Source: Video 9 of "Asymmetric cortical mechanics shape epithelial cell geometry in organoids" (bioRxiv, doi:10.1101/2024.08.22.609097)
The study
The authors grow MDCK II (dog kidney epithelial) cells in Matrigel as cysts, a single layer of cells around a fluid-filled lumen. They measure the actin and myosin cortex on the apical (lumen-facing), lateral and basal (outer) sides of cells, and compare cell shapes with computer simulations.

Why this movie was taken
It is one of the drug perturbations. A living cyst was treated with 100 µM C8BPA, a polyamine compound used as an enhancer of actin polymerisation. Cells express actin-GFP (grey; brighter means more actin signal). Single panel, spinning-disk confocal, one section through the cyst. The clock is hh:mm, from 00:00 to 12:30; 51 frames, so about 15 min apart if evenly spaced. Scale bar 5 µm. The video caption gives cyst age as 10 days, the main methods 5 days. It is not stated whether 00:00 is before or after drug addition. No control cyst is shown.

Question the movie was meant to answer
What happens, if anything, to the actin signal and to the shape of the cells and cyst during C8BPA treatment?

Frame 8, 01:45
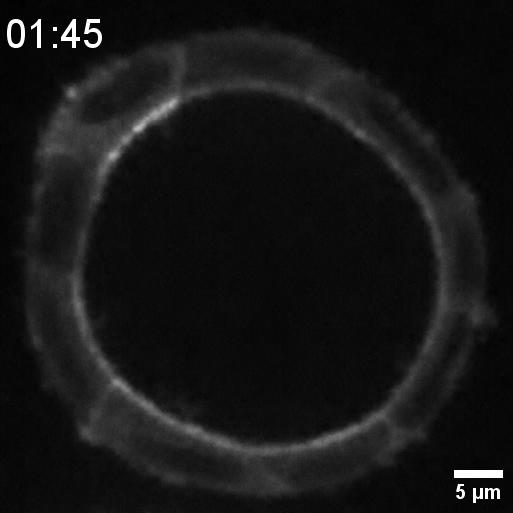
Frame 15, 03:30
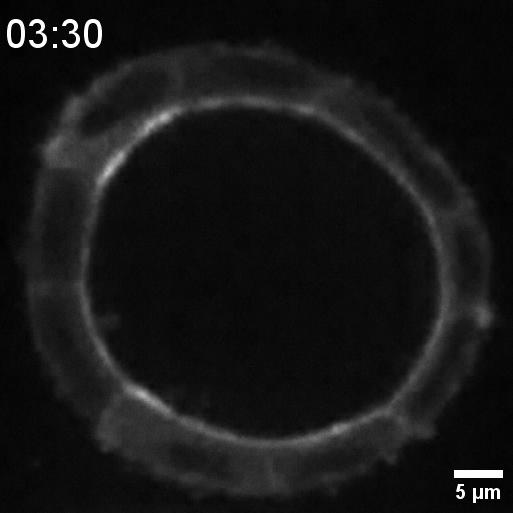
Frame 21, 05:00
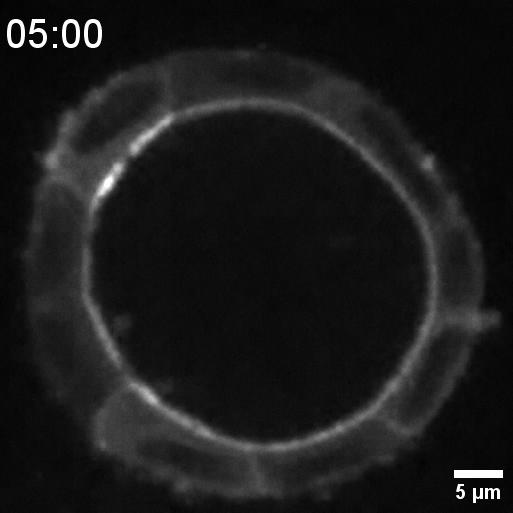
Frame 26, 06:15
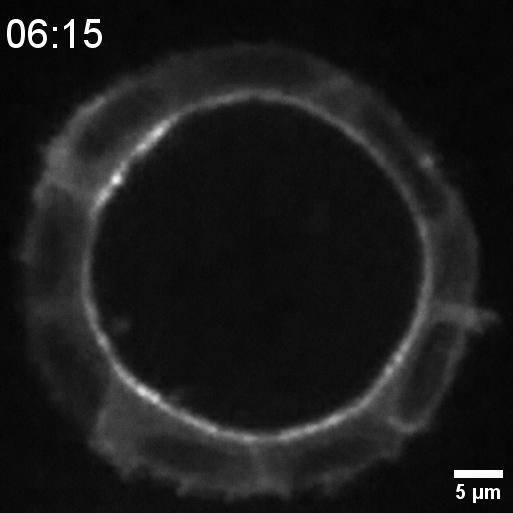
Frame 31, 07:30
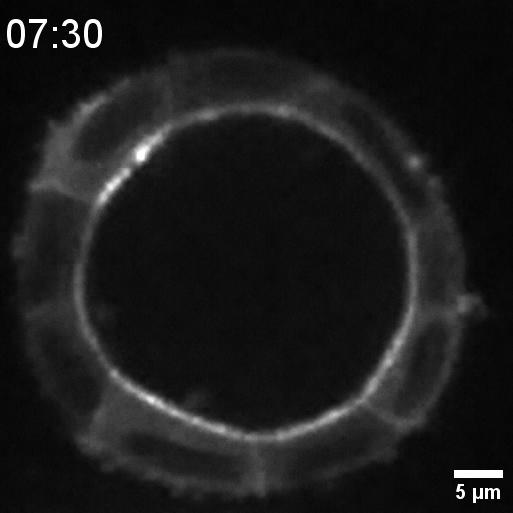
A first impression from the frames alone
The brightest apical actin switches between two preferred ends of one cell over hours. Seen: the cell thickens apical actin beside the contact opposite the faint neighbour at 01:00-01:15. The densest cluster is toward the faint neighbour at 03:45-05:15, on the opposite side at 07:00-07:30, beside the faint neighbour again from 08:00 to about 10:15, and on the opposite side at 12:00. Both ends are bright at 12:15-12:30. A dimmer middle or gap recurs (05:00, 06:15, 07:45, 12:30) while apical length hardly changes. Established: actomyosin can form pulses or competing clusters, usually over minutes. Inference: two sites may compete for a limited pool of actin or nucleators, giving a slow seesaw. Only about two cycles are visible and the spacing is irregular, so a true oscillation is not shown. The notes report the individual reversals but not this two-site pattern.

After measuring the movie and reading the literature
Actin's brightest patch changes ends without clear seesaw
In the one kidney cyst cell measured, two long-lived actin-rich patches on the lumen-facing surface take turns being brighter over hours, with no sign that one grows strongly at the other's expense, although shifts in focus may cause some of the changes.

Untested first: there is no z-stack, myosin marker or long untreated control, and no other cell was measured in cell coordinates. Everything below concerns one cell in one optical section during C8BPA treatment.

I straightened the apical (lumen-facing) cortex of the brightest cell over all 51 frames. Two bright lanes persist, about a quarter and three quarters along, with a gap that is dimmer than both in 76% of frames. The brighter half changes five times. A separate peak measure finds 5 of 5 within one frame, with a few extra brief changes. But the count of clean switches is small. Three of five coincide with large image mismatch, the one at 28 vanishes when the midpoint and centring are changed and sits beside a jump of the detected edge, and only the switch at frame 33 is both insensitive to midpoint and at a stable step. Changes in the ratio are also twice as large at whole-image brightness steps, though they do not correlate with mismatch overall. Apical length is not constant; it falls from about 12 to 10 um.

A seesaw predicts that one end falls as the other rises. Halves correlate +0.26, outer parts +0.04, and detrended residuals -0.10; the sum varies as two independent ends would. Strong immediate exchange would usually have given about -0.45; weak exchange would have been missed. Three results lean against simple independent noise: +0.26 just exceeds the shift null, residuals are negatively related at lags of 2-4 frames, and the ratio is slower than AR(1) noise with an autocorrelation of +0.61 at 19 frames. The last was not tested against surrogates. Neither an oscillator nor a shared limited pool is shown, and weak or delayed coupling is open.

By eye, bright end patches exist before drug in 2 of 3 cysts of Movie 7, so patches do not require C8BPA. In Movie 8 one cell's bright spot shifts along its apex without a seen return. Whether C8BPA affects switching cannot be told.

The paper gives before-and-after shapes and apical/basal ratios, not this pattern. It notes that apical actin lies in dense microvilli, so signal depends on the cut, which favours caution about focus. The nearest opened paper, PMC6776615, describes minute-scale flow from contacts. What remains is a modest description: two actin patches changing rank in one cell, cause unknown. One-minute z-stacks of treated and untreated cysts would decide.

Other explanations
1. Patches moving through the focal plane, or acquisition/focus steps, cause most switches: 30%. For: one section; 3 of 5 switches at large-mismatch steps; R/L changes twice as large at brightness steps; one side contact fades and returns. Against: 28 and 33 are at low-mismatch steps; no overall correlation. Local movement out of plane is not excluded for any switch.
2. Competition for a limited pool (first reader): 10%. For: visible alternation; lagged negative correlations; ends opposed at frames 33-38. Against: no negative correlation at zero lag beyond -0.10, sum not conserved, both ends high at frames 23 and 31 (31 is also a brightness-step frame). Weak exchange not excluded.
3. True oscillation: 5%. For: autocorrelation +0.61 at lag 19. Against: about two cycles, irregular. The spectral test (p about 0.7) is weak because the largest component was the whole-movie trend.
Not exclusive: inward drift of patches from contacts. Slopes (corrected) about 0.27 um/h in frames 14-24, 0.6 in 27-32 and 0.12 in 33-47, but about -0.05 in 48-51; noisy and edge-dependent. Role of C8BPA: cannot tell.

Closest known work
Nearest opened: PMC6776615 (C. elegans embryo). Same: apical actomyosin is uneven relative to cell contacts and moves from contacts. Differs: flow at um/min, myosin and PAR proteins, no alternation of two ends. Left as new: only a description of two apical patches changing rank over hours in one treated cyst cell.
Also opened (passages): PMC13244296 (MDCK monolayer), asynchronous calcium between cells, no switching patches found; PMC11394060 (BPA-C8 in sea urchin eggs), fibrous links between microvilli and altered cortical actin, no apical patch time course found.
Search extracts only: PMC4656187 (medial myosin pulses of 1.5-6 min) and PMC5865161 (basal myosin oscillation with junction-to-medial ROCK flow); PMC10238495 (self-evolving microridge patterns).

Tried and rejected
First contour tracing left the cortex and was discarded. The um scale in a check came from the label text, corrected in a check. Tests for oscillation, correlation against shifts, an injected seesaw and inward drift did not establish a mechanism, and some results lean the other way (lags, recurrence). Fixed-angle windows elsewhere in the ring and the Movie 8 kymograph are not in cell coordinates and are not used as controls. Removed from the earlier version: that both ends rise together in 38-45 (at 38 they are opposed), and that Movie 8 shows no movement.

